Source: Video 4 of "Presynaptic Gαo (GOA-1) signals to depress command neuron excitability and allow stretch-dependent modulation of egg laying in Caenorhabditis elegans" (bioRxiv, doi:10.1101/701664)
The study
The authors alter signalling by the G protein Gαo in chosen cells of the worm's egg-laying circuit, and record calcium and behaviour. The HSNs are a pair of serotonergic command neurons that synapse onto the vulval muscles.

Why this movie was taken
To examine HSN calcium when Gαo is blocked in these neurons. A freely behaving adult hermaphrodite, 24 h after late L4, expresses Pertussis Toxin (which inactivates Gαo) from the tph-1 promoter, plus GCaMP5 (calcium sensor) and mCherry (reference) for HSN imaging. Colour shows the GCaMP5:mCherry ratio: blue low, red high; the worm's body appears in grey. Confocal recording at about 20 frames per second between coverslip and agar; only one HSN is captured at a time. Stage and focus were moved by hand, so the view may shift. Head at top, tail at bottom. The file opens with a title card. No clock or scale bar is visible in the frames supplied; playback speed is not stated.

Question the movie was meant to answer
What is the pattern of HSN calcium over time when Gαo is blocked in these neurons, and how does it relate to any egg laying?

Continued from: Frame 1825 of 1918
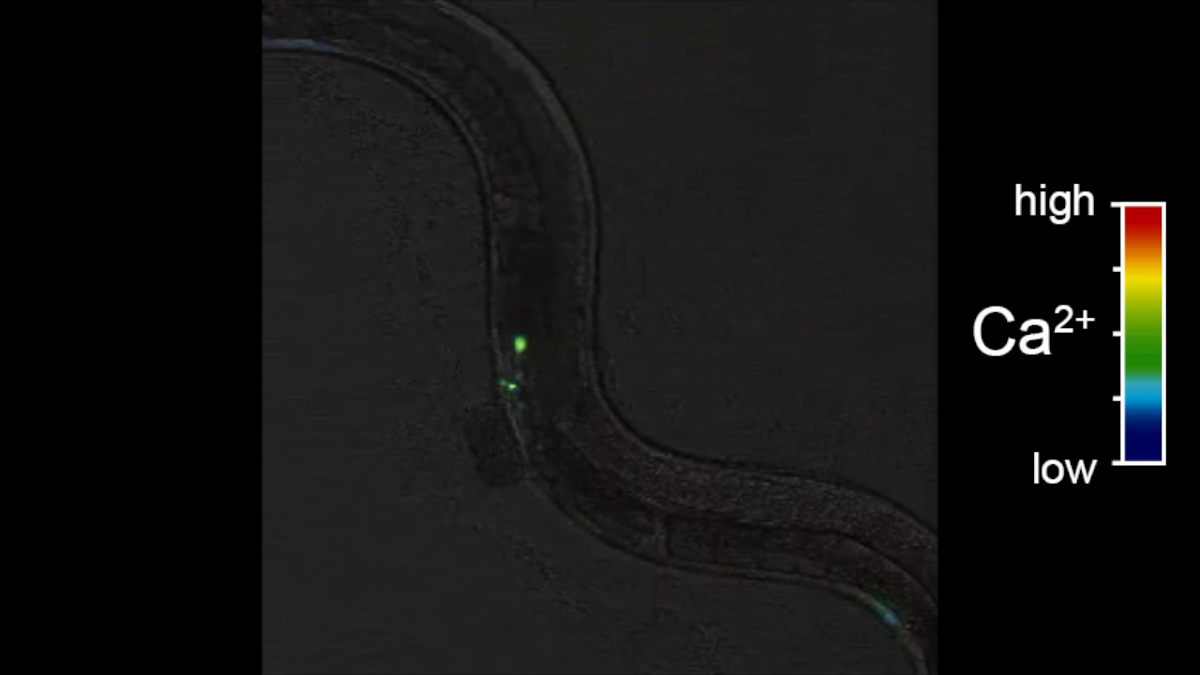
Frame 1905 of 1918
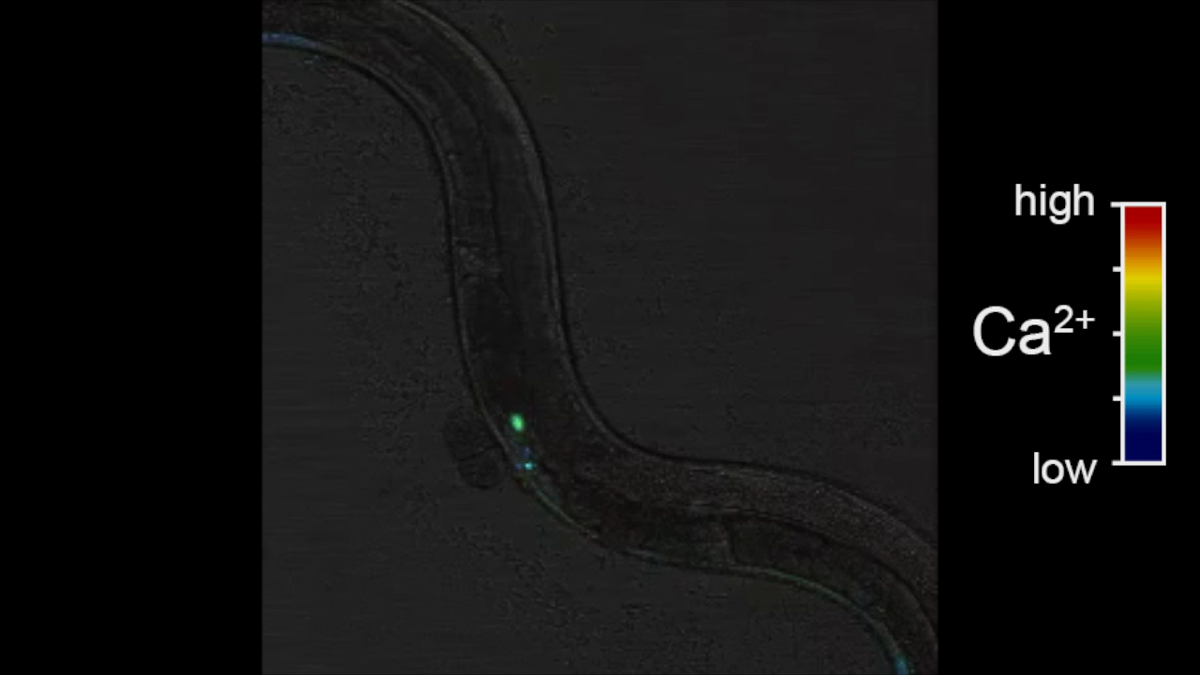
The HSN finishes its fourth transient, with calcium leaving the vulval synapses first and the soma later, as before. The presumed synaptic points drop from about a third of the scale to a quarter or below, while the soma settles to about a third, its resting level. Spiking has probably stopped, leaving pumps and exchangers to clear what remains.

In other work, egg passage deforms the uv1 cells, whose tyramine opens the LGC-55 chloride channel on HSN, a brake that needs no Gαo (PMC5142809). It could have helped here, but the decline began before the egg was seen, and three earlier transients ended without visible laying, so it cannot be the only off-switch.

The worm creeps along its bend, synaptic region leading, until the vulva lies beside the egg, and no second egg emerges. Without Gαo in HSN, then, transients recur with quiet gaps between them, and one of the four onsets is accompanied by visible laying.

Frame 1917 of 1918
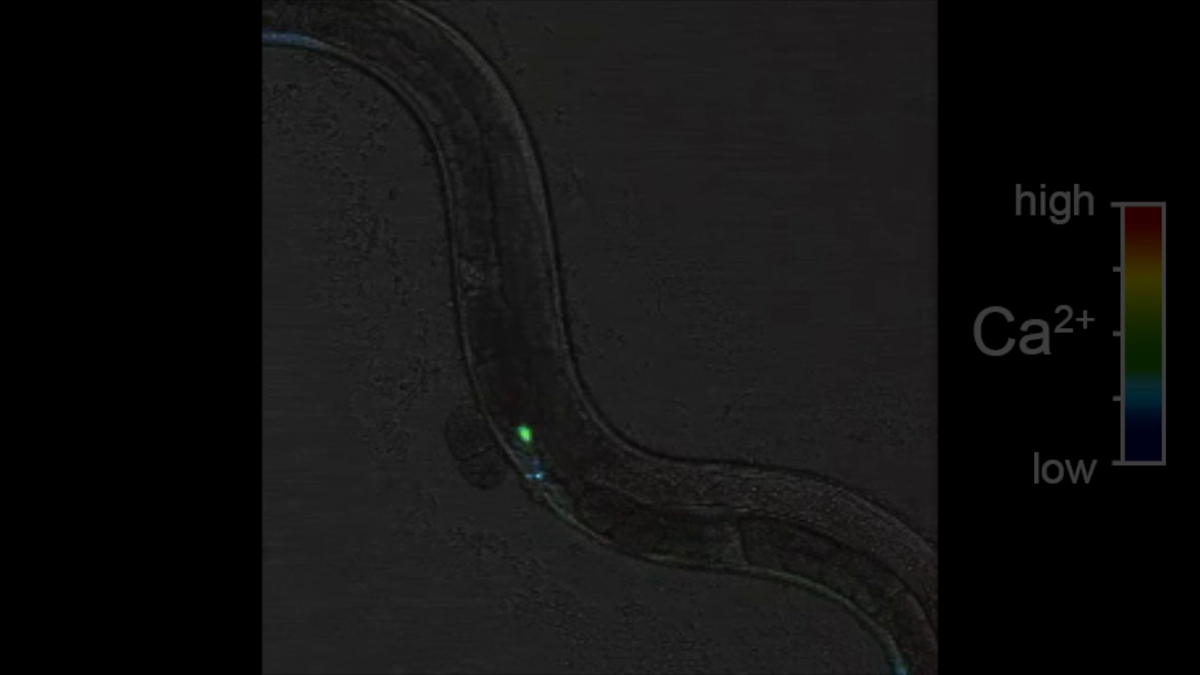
The HSN ends the recording quiet. The presumed synaptic points by the vulva flicker between a tenth and a quarter of the scale, and the soma holds at about a third with no new rise. This is the level at which the soma rested in earlier gaps, so it has probably stopped spiking, with the synapses a little short of their lowest level. The ratio scale dims only because the movie is ending.

The worm barely moves, the egg stays beside the vulva and no second egg emerges. One cross-wall still divides the egg into a larger and a smaller part, as expected for a two-cell embryo.

With Gαo blocked, this HSN shows four recurrent onsets separated by quiet gaps, plus the elevation already decaying at the start. Only one is accompanied by visible laying. Loss of Gαo probably makes HSN reach threshold more often, but spacing within one burst cannot show that, because wild-type bursts have similar spacing (PMC5142809). Egg release probably also depends on the vulval muscles and egg supply.

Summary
HSN neurons release serotonin and NLP-3 peptides that make the vulval muscles excitable; other work shows that Gαo normally restrains them. With Gαo blocked, this HSN alternated between calcium transients and quiet gaps. An elevation was already decaying when the worm appeared (frame 121). New onsets followed near frames 350, 880, 1210 and 1675. Each time the synaptic region near the vulva rose within a few frames from about a tenth to over four-fifths of the scale, stayed above half-height for 92–108 frames and then emptied. The soma rose slightly later, from a resting level of about a third to between half and three-quarters, and drained more slowly. Renewed spiking and calcium entry, followed by pumping, probably explain this. During the fourth transient's decline, between 1793 and 1797, one egg came out, about 120 frames after onset. HSN was quiet again by the end, with no second egg. If each movie frame is one recorded at 20 per second, the onsets were about 26, 16 and 23 seconds apart, each synaptic transient lasted about 5 seconds at half-height, and the egg came 6 seconds after onset. Published wild-type HSN transients last about 4 seconds at half-height (PMC5142809), so real-time playback is plausible.

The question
The movie answers partly. Without Gαo signalling, this HSN fires recurrent, irregularly spaced transients and is neither continuously active nor silent. Its link to laying is loose: the one egg followed the fourth synaptic peak, while three earlier onsets had none. In the study's wild-type control movie, also from an active state, three HSN transients about 420–450 frames apart each carried an egg, 74–92 frames after onset. Spacing within this burst is therefore not obviously different from normal; what differs here is that most transients lay nothing. The study's own averages, about 1.9 transients per minute with the toxin against 0.4 in controls, suggest that Gαo mainly lengthens the silent periods, which this short clip cannot show. Loose coupling alone is not abnormal, since only 11% of wild-type HSN transients accompany an egg (PMC5142809), so HSN activity looks permissive rather than sufficient. The tph-1 promoter leaves effects from other serotonergic neurons possible.

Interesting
1. The synaptic region empties before the soma after each transient (361–681, 1281–1521). Compartments may differ in clearance or channels. The order is clear, the cause is not. Brief optogenetic HSN stimulation with fast imaging of both compartments would measure decay; a calcium-insensitive reporter would check the soma's higher resting ratio.

2. Bursts end without Gαo, and the last began to end before its egg was laid. Intrinsic potassium currents or lapsing excitatory input could stop them; egg-triggered uv1 inhibition cannot be the only off-switch. Confidence is moderate, since toxin block may be incomplete. Removing potassium channels, synaptic input or LGC-55 in toxin-expressing worms would distinguish these.

3. The laid egg has one cross-wall dividing it unequally, so it is probably a two-cell embryo, and few eggs are evident in a uterus that in the control is packed. Brief retention fits hyperactive laying, and scarcity of eggs could explain the three transients without one: HSN fires, but the uterus may have nothing to expel. This also suggests that HSN fires without much stretch from stored eggs. Confidence in the embryo stage is good, in the explanation moderate. Counting uterine eggs and imaging vm2 calcium with HSN would separate egg supply from muscle failure.

